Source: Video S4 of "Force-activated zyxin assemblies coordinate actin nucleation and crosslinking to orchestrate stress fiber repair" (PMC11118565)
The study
The authors use purified proteins, and some live-cell imaging, to ask how the LIM-domain protein zyxin works with the actin regulators VASP and ɑ-actinin at mechanically damaged actin-myosin bundles (stress fibers).

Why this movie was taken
It tests the physical behaviour of droplets made by mixing the three purified human proteins, 1 µM each; there are no cells. Each protein is Halo-tagged and dye-labelled: zyxin (Janelia Fluor 646), VASP (Janelia Fluor 549), ɑ-actinin (Alexa Fluor 488). Whether this clip's mix contained the crowding agent PEG is not stated for the movie. Imaging is iSIM on PEG-coated glass, one frame per second. An early part shows neighbouring droplets as a merge (zyxin magenta, VASP yellow, ɑ-actinin cyan) plus three single-channel panels; a later part shows a photobleaching (FRAP, 405 nm laser) experiment in three single-channel panels. Single channels are inverted: darker means more signal. Clock is minutes:seconds, and may restart between parts; scale bars 2 µm.

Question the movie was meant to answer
How do droplets behave when near one another, and what happens to each protein's signal in a droplet after bleaching?

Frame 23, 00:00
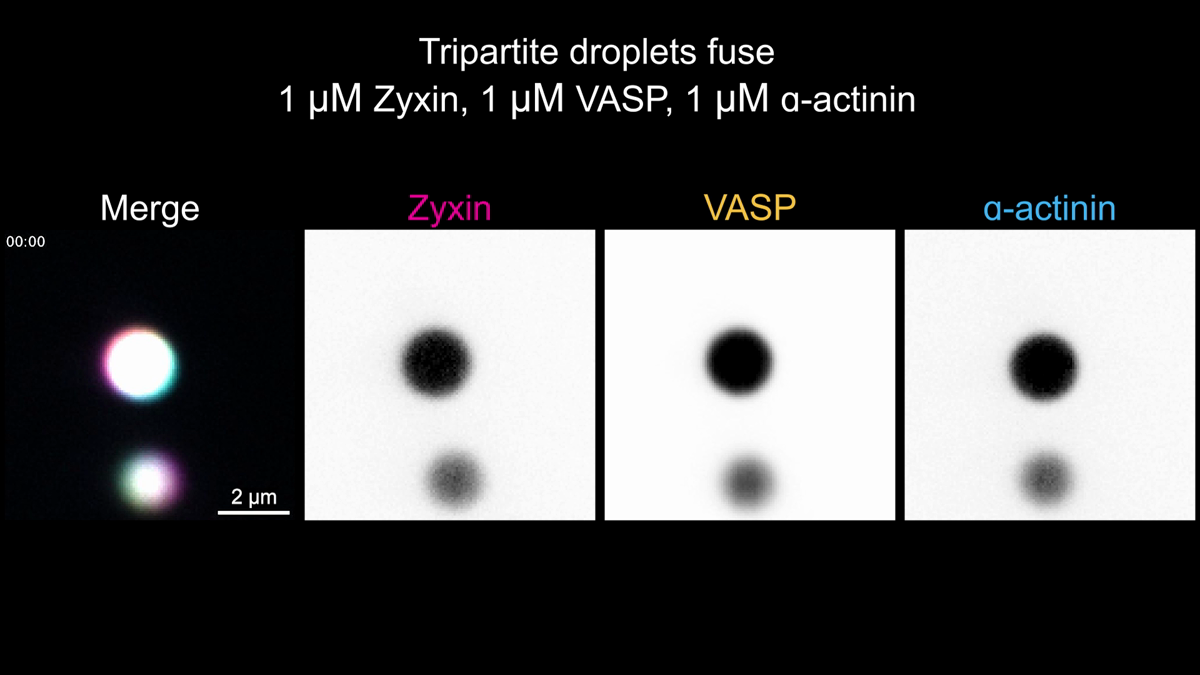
Three purified proteins have condensed together into dense droplets, with no cells and no listed actin. From other work, zyxin's proline-rich repeats bind the EVH1 domains of VASP, a tetramer, while a separate N-terminal site binds ɑ-actinin, an antiparallel dimer. Such many-handed partners can crosslink into a network that separates from solution, which is probably what holds these droplets together. In cells, zyxin's LIM domains bring it to strained or torn stress fibers, where VASP promotes actin assembly and ɑ-actinin crosslinks filaments; a condensate could concentrate both activities at the damage. The experiment asks whether the material is liquid: whether touching droplets coalesce and round up, and whether each protein's signal returns after bleaching.

At this moment two droplets remain separate, with about 1.5 µm of solution between them. Zyxin, VASP and ɑ-actinin are all strongly enriched in both over the surrounding solution. The larger, about 2 µm wide, has a circular outline, as surface tension would produce, though a round shape alone does not prove fluidity. The fainter one is blurred in every channel, so it probably sits outside the focal plane rather than holding less protein. The protein signals are offset in opposite directions in the two droplets, more likely from drift between exposures than from internal layering.

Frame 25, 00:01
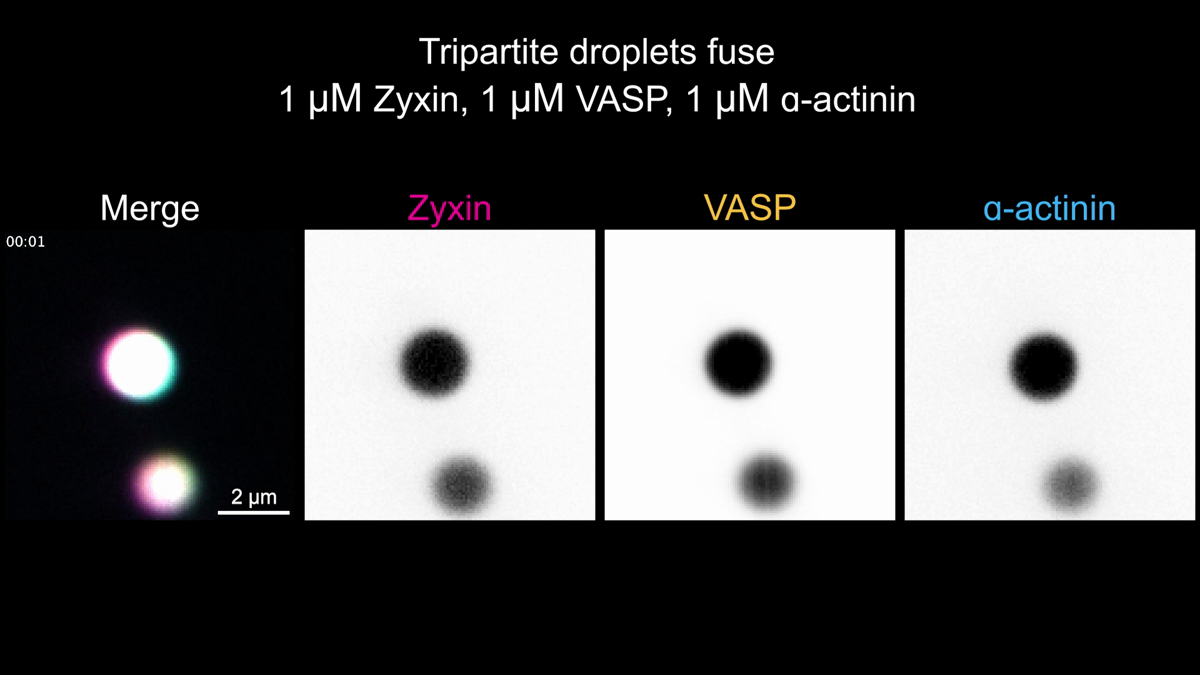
The smaller droplet is wandering through the solution while the larger stays put, so the two have not yet met. The smaller one shifts sideways by roughly 0.2 to 0.7 µm depending on the protein channel, about what thermal jostling would give a free droplet this size in water in one second. The larger moves hardly at all, probably because it rests on or near the coated glass. The step brings them no closer, which fits a random walk rather than attraction.

In the smaller droplet, zyxin and VASP signals strengthen and sharpen while α-actinin's weakens slightly. Bobbing through focus between exposures explains this better than exchange of protein within a second. The smaller droplet's protein offset has also reversed, confirming that it reflects motion, not layering. The larger droplet's offset persists without comparable movement, so there I now favour a fixed misalignment between channels. Fluidity remains untested until they touch.

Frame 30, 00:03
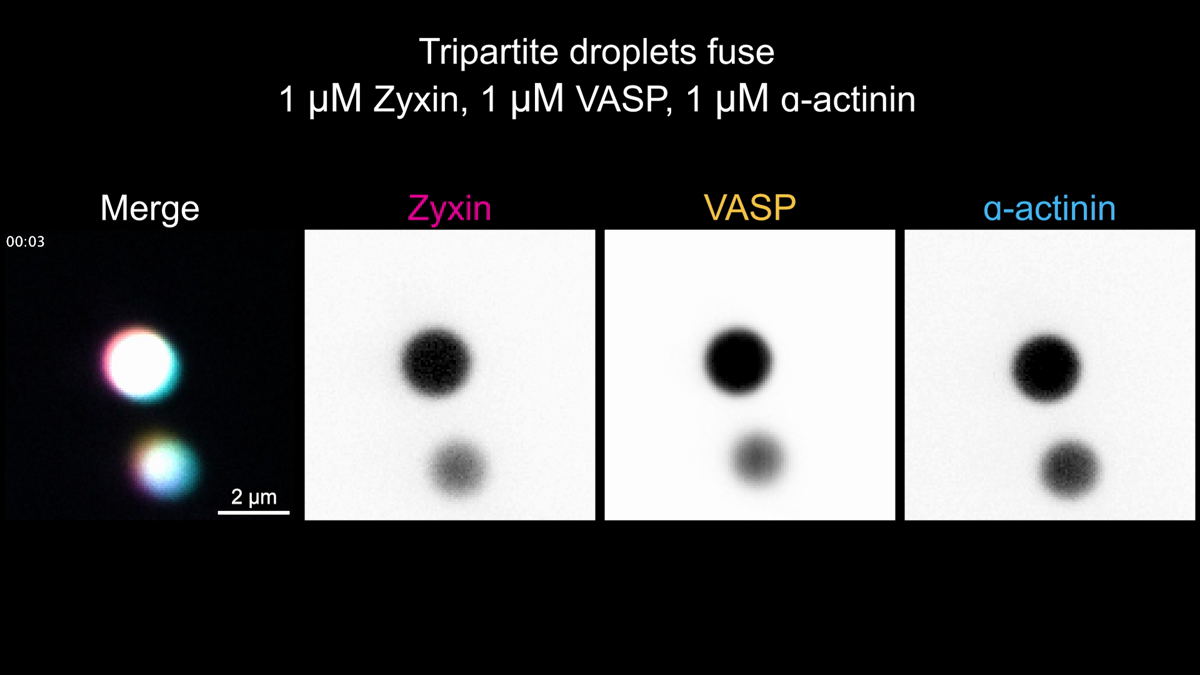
The smaller droplet has drifted toward the larger one, but they have not touched. The solution between them has narrowed by roughly 0.5 µm, to about 1 µm, while the larger droplet stays almost fixed. A net step of this size over two seconds is within what diffusion allows, so no attraction is needed. Binding between zyxin, VASP and α-actinin acts over nanometres and could not reach across this gap. The path was also not a smooth approach: at 00:02 the small droplet's zyxin image lay over 0.5 µm from the other two, so it was still moving between exposures.

In the smaller droplet, VASP became nearly as intense as in the larger droplet at 00:02, then faded by 00:03 while α-actinin stayed strong. That supports the earlier view that its faintness reflects movement through focus, not lower protein content. Both droplets remain round and separate, so diffusion has only brought them closer, and fluidity is still untested.

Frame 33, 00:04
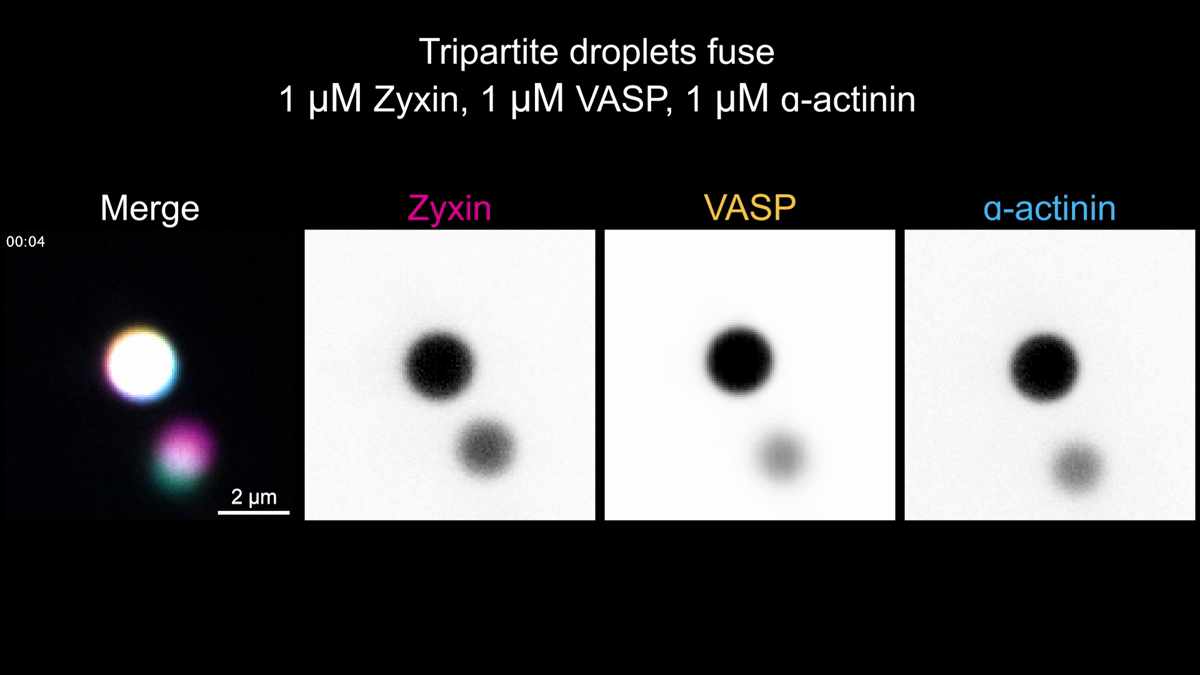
The smaller droplet keeps jittering beside the larger one, still separated by solution. Its zyxin image has moved about 1 µm, VASP's about 0.7 µm and α-actinin's only 0.3 µm, so the droplet was travelling between exposures. Only zyxin shows a clearly narrower gap, about 0.8 µm; in VASP and α-actinin the spacing barely changed, so diffusion has not produced a steady approach. A micrometre in a second is still within thermal motion for a droplet this size in water.

The smaller droplet now looks split into a zyxin-rich side and a side with VASP and α-actinin. Zyxin probably has not demixed from its partners: each protein still forms a whole, rounded spot, and zyxin strengthened while the other two faded, as expected if the droplet also moved through focus.

The larger droplet's channel offset has shrunk, so fixed misalignment cannot fully explain it; slight jiggling probably contributes. With no contact, fluidity is still untested.

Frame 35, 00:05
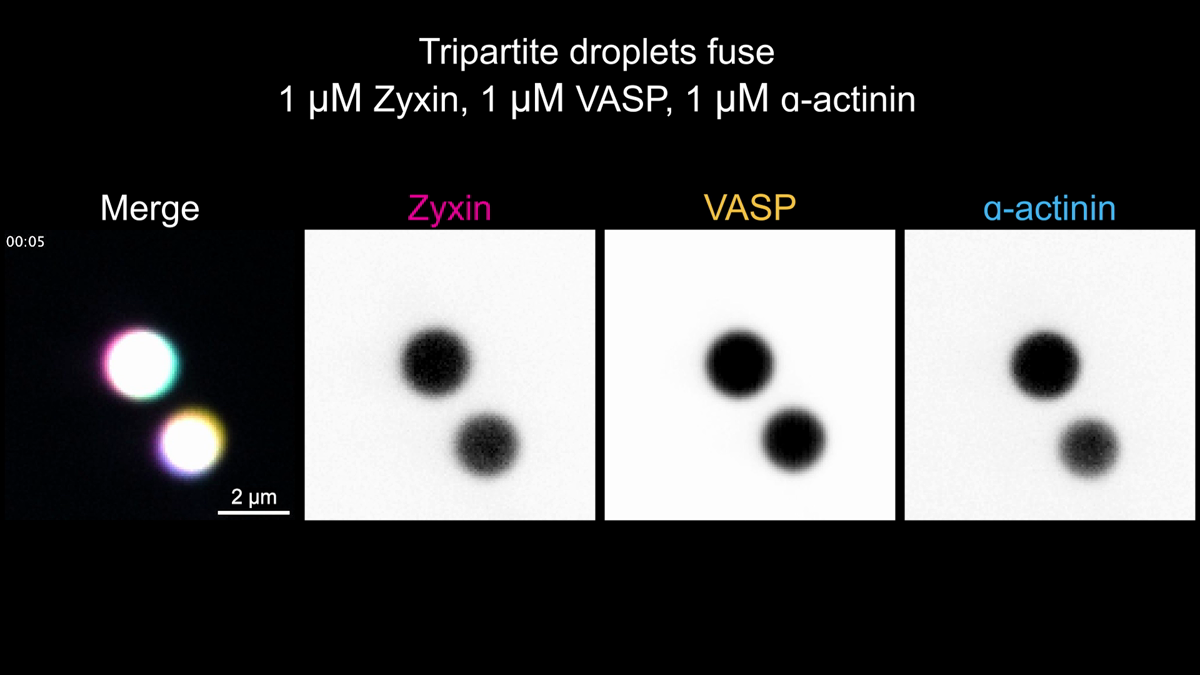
The smaller droplet is carrying all three proteins together as it diffuses nearer its neighbour, but the two still have not touched. VASP and α-actinin have each moved about 0.6 µm toward the larger droplet while zyxin stayed nearly put, so the three signals overlap again as one body. Demixed phases would be unlikely to realign within a second, which strengthens the view that the split at 00:04 came from motion between exposures. About 0.8 µm of solution remains between the droplets.

The droplet has probably also risen or sunk into focus: VASP now looks as dense as in the larger droplet, and α-actinin has strengthened. With sharper edges, it measures about 1.7 µm against 1.9 µm, so the two are closer in size than the blur suggested. Zyxin and α-actinin remain paler than in the larger droplet, which could reflect residual defocus or uneven exposure timing rather than different composition. Fluidity remains untested without contact.

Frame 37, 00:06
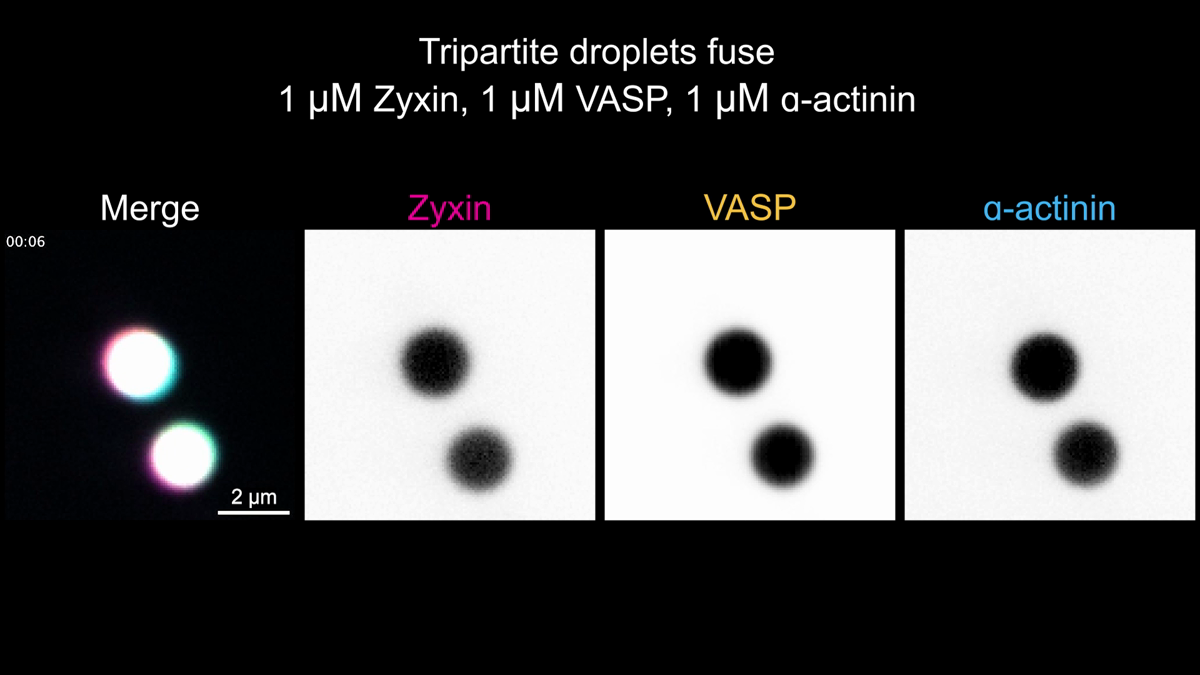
The smaller droplet has diffused back away from its neighbour, so the approach at 00:05 did not end in contact. Its zyxin and VASP images have moved about 0.5 µm and open the solution gap by about 0.3 µm, to roughly 1.2 µm. α-Actinin has moved only about 0.2 µm and its gap, about 0.9 µm, is almost unchanged. A retreat this close shows no sign of a lasting pull between the droplets and fits a random walk in which any meeting is left to chance.

α-Actinin's signal in the smaller droplet has darkened and sharpened, nearly matching the larger droplet's. Its earlier paleness was therefore probably defocus rather than a shortage of protein. Zyxin remains somewhat paler there, so a modest difference in focus or content is still possible. The three proteins overlap closely as one round body. In the nearly still larger droplet α-actinin again sits about 0.3 µm from zyxin, much as in most earlier frames, which points to some fixed channel misalignment. Fluidity remains untested.

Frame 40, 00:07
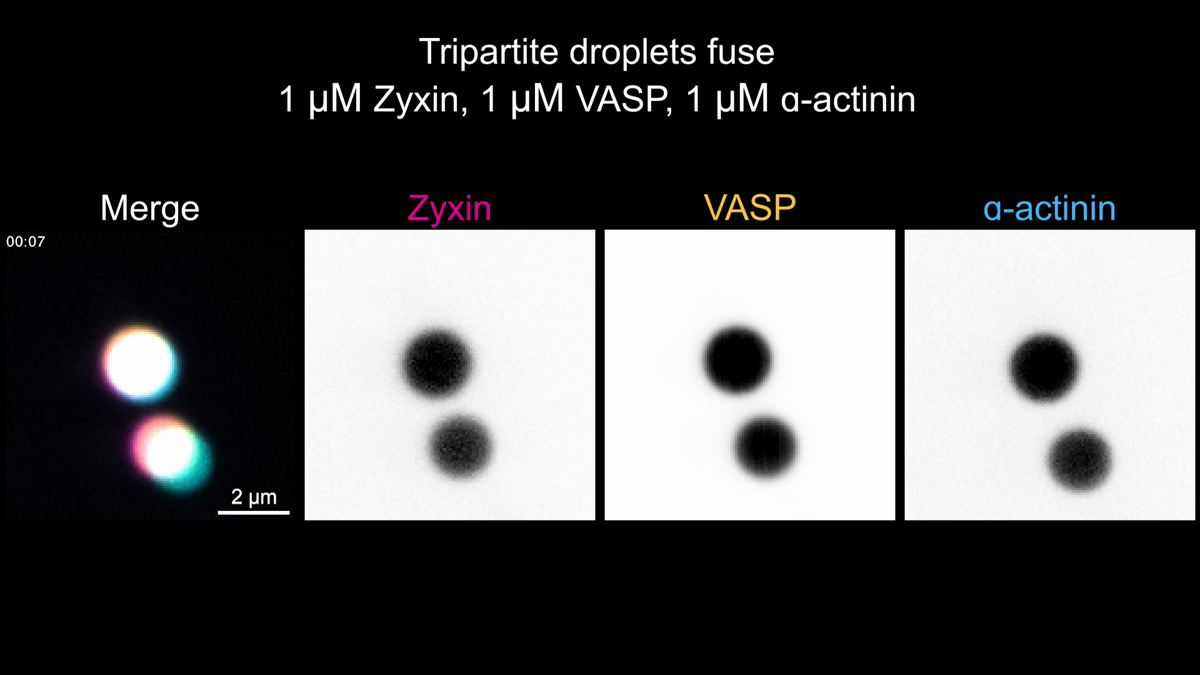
The smaller droplet is diffusing back toward its neighbour, undoing the retreat at 00:06, but the two still have not touched. Its zyxin image has moved about 0.6 µm and VASP's about 0.5 µm, narrowing the solution gap to roughly 0.6 and 0.8 µm. α-Actinin has shifted only about 0.2 µm and still shows a gap near 1 µm. This reversal within a second again fits a random walk.

α-Actinin now lies apart from overlapping zyxin and VASP, whereas at 00:04 zyxin was the outlier. Which protein stands apart changes, which argues against a fixed layered or demixed structure. The lag probably reflects exposure order: if α-actinin is imaged first and zyxin last, α-actinin shows the droplet before its step, much as it trailed at 00:04 and caught up at 00:05.

α-Actinin's signal in the smaller droplet has paled again, probably from movement through focus. Both bodies stay round, and fluidity remains untested.

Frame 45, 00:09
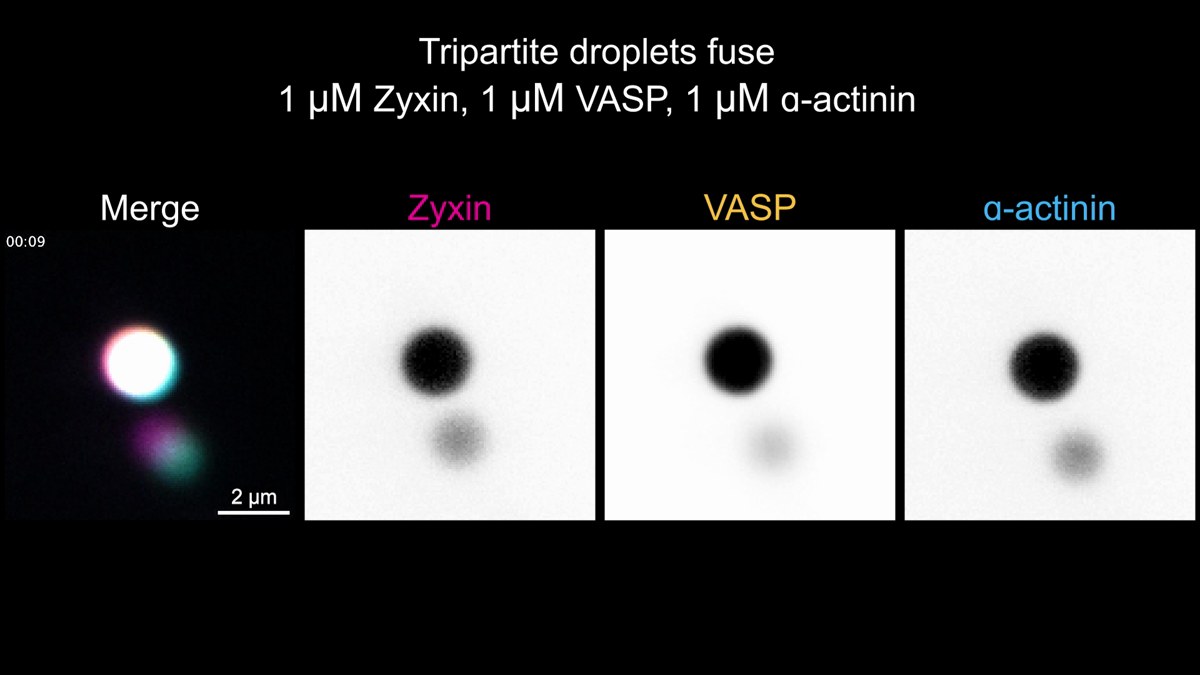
The smaller droplet is probably leaving the focal plane, so vertical diffusion is now separating it from its neighbour. Its zyxin, VASP and α-actinin signals all fade and blur over two seconds, VASP's most. The larger droplet stays dense and sharp in all three, which argues against bleaching or general dissolution. Partial dissolution of the small one alone is not excluded, but would be surprisingly fast. If the larger droplet rests near the glass, the smaller has probably risen. Spacing in the image then understates the true distance between them.

The proteins still travel as one body. At 00:08 α-actinin came into register with VASP, close to where zyxin and VASP had been at 00:07. At 00:09 α-actinin lies farthest from the larger droplet, VASP slightly nearer, and zyxin closest. That sequence supports the proposed exposure order (α-actinin, VASP, zyxin). After allowing for the steady offset between channels, the droplet moved roughly 0.5 µm between first and last. No contact has occurred, so fluidity remains untested.

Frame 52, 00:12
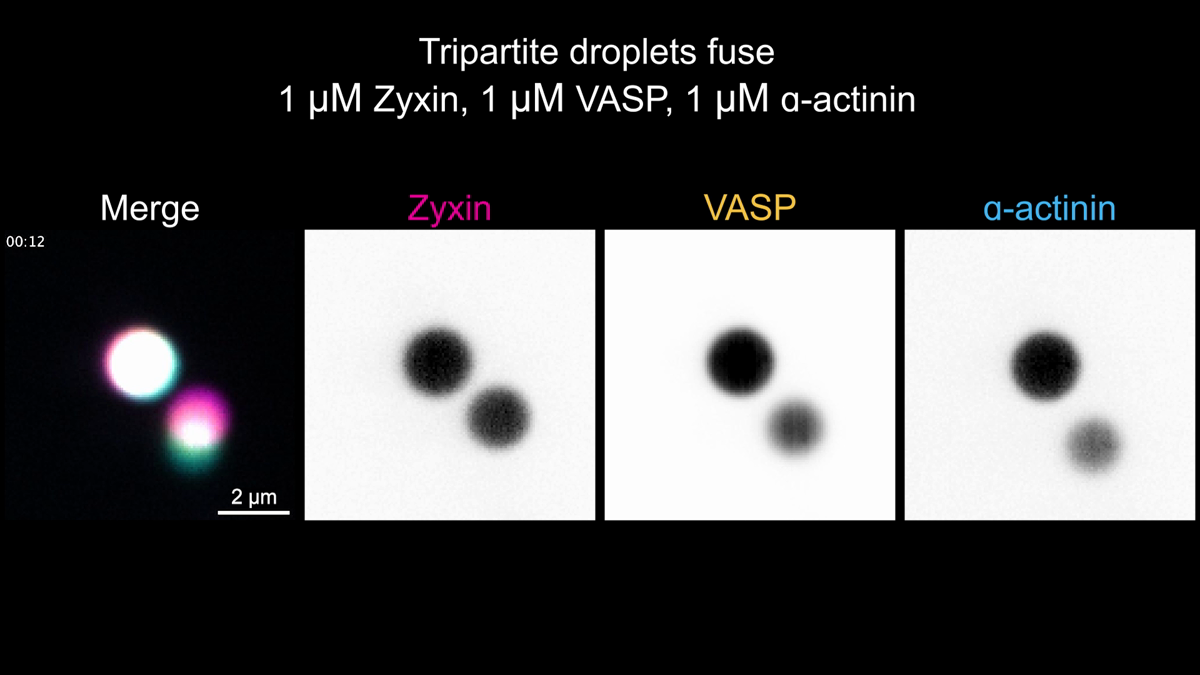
The smaller droplet has diffused back into focus and close to its neighbour, but solution still separates them. Its zyxin signal is dense and sharp again, and VASP and α-actinin had both strengthened by 00:11, so the fading at 00:09 was vertical motion rather than the partial dissolution I had left open.

The droplet did not approach steadily: it lay nearer at 00:10, backed off by about 0.3 to 0.4 µm at 00:11, then returned while swinging around the larger droplet's side. That again fits a random walk.

By 00:12 zyxin leads toward the neighbour, with a gap of about 0.5 µm, VASP follows, and α-actinin trails at roughly 0.8 µm. The signals also strengthen in that order, palest for α-actinin and densest for zyxin, as expected if the droplet rose or sank into focus during the exposures. α-Actinin sits near where zyxin was a second earlier, which strengthens the proposed exposure order (α-actinin, VASP, zyxin) and argues against demixing. Zyxin would then give the latest position. Neither droplet deforms or bridges to the other, so fluidity remains untested.

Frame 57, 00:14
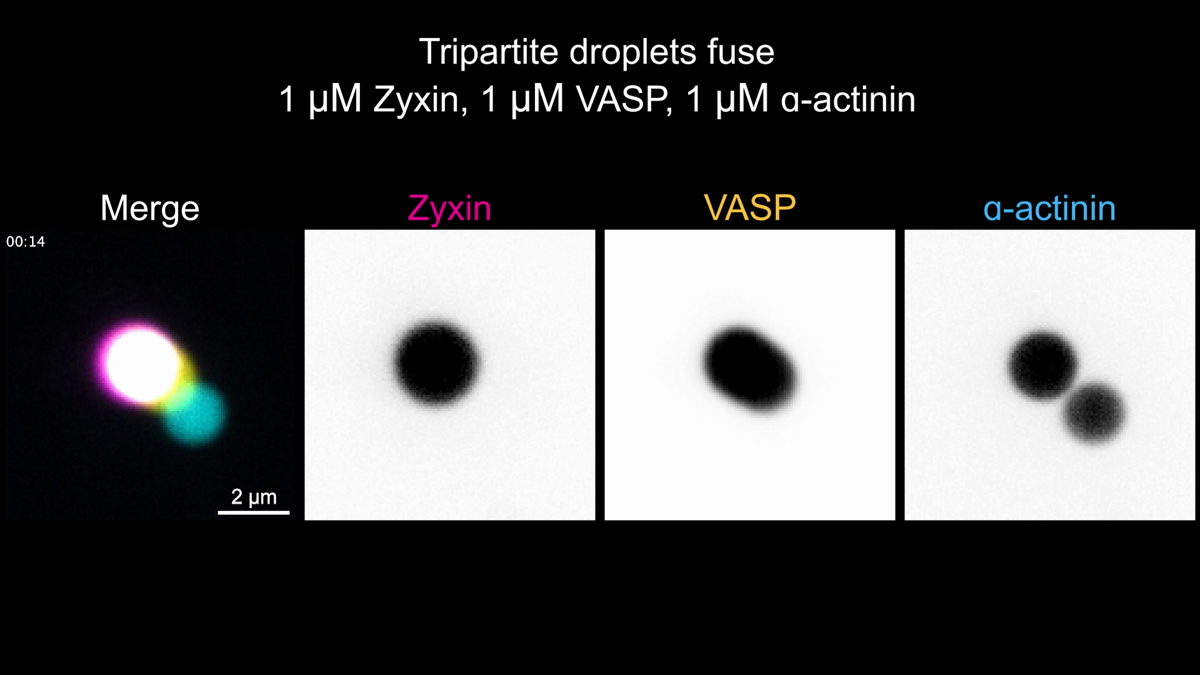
The two droplets have coalesced, and the merged body has rounded up within a second, so the condensate flows like a liquid. The frame appears to catch fusion in the proposed exposure order: α-actinin still shows two round droplets at or almost at contact, VASP one elongated, neckless body, and zyxin one sphere. Three proteins taking different shapes in one object is far less likely, given how they have travelled together.

Once the surfaces met, crosslinks between zyxin, VASP and α-actinin probably broke and re-formed fast enough for surface tension to pull the pair into the smallest surface area; a gel would have stalled as a dumbbell. The sphere, about 2.3 µm wide, matches the combined volume of droplets 1.9 and 1.7 µm across, so little material was lost.

It sits centred where the larger droplet was rather than midway between the two, which supports anchoring at the glass, though drift may contribute. Molecular exchange still awaits the bleaching test.

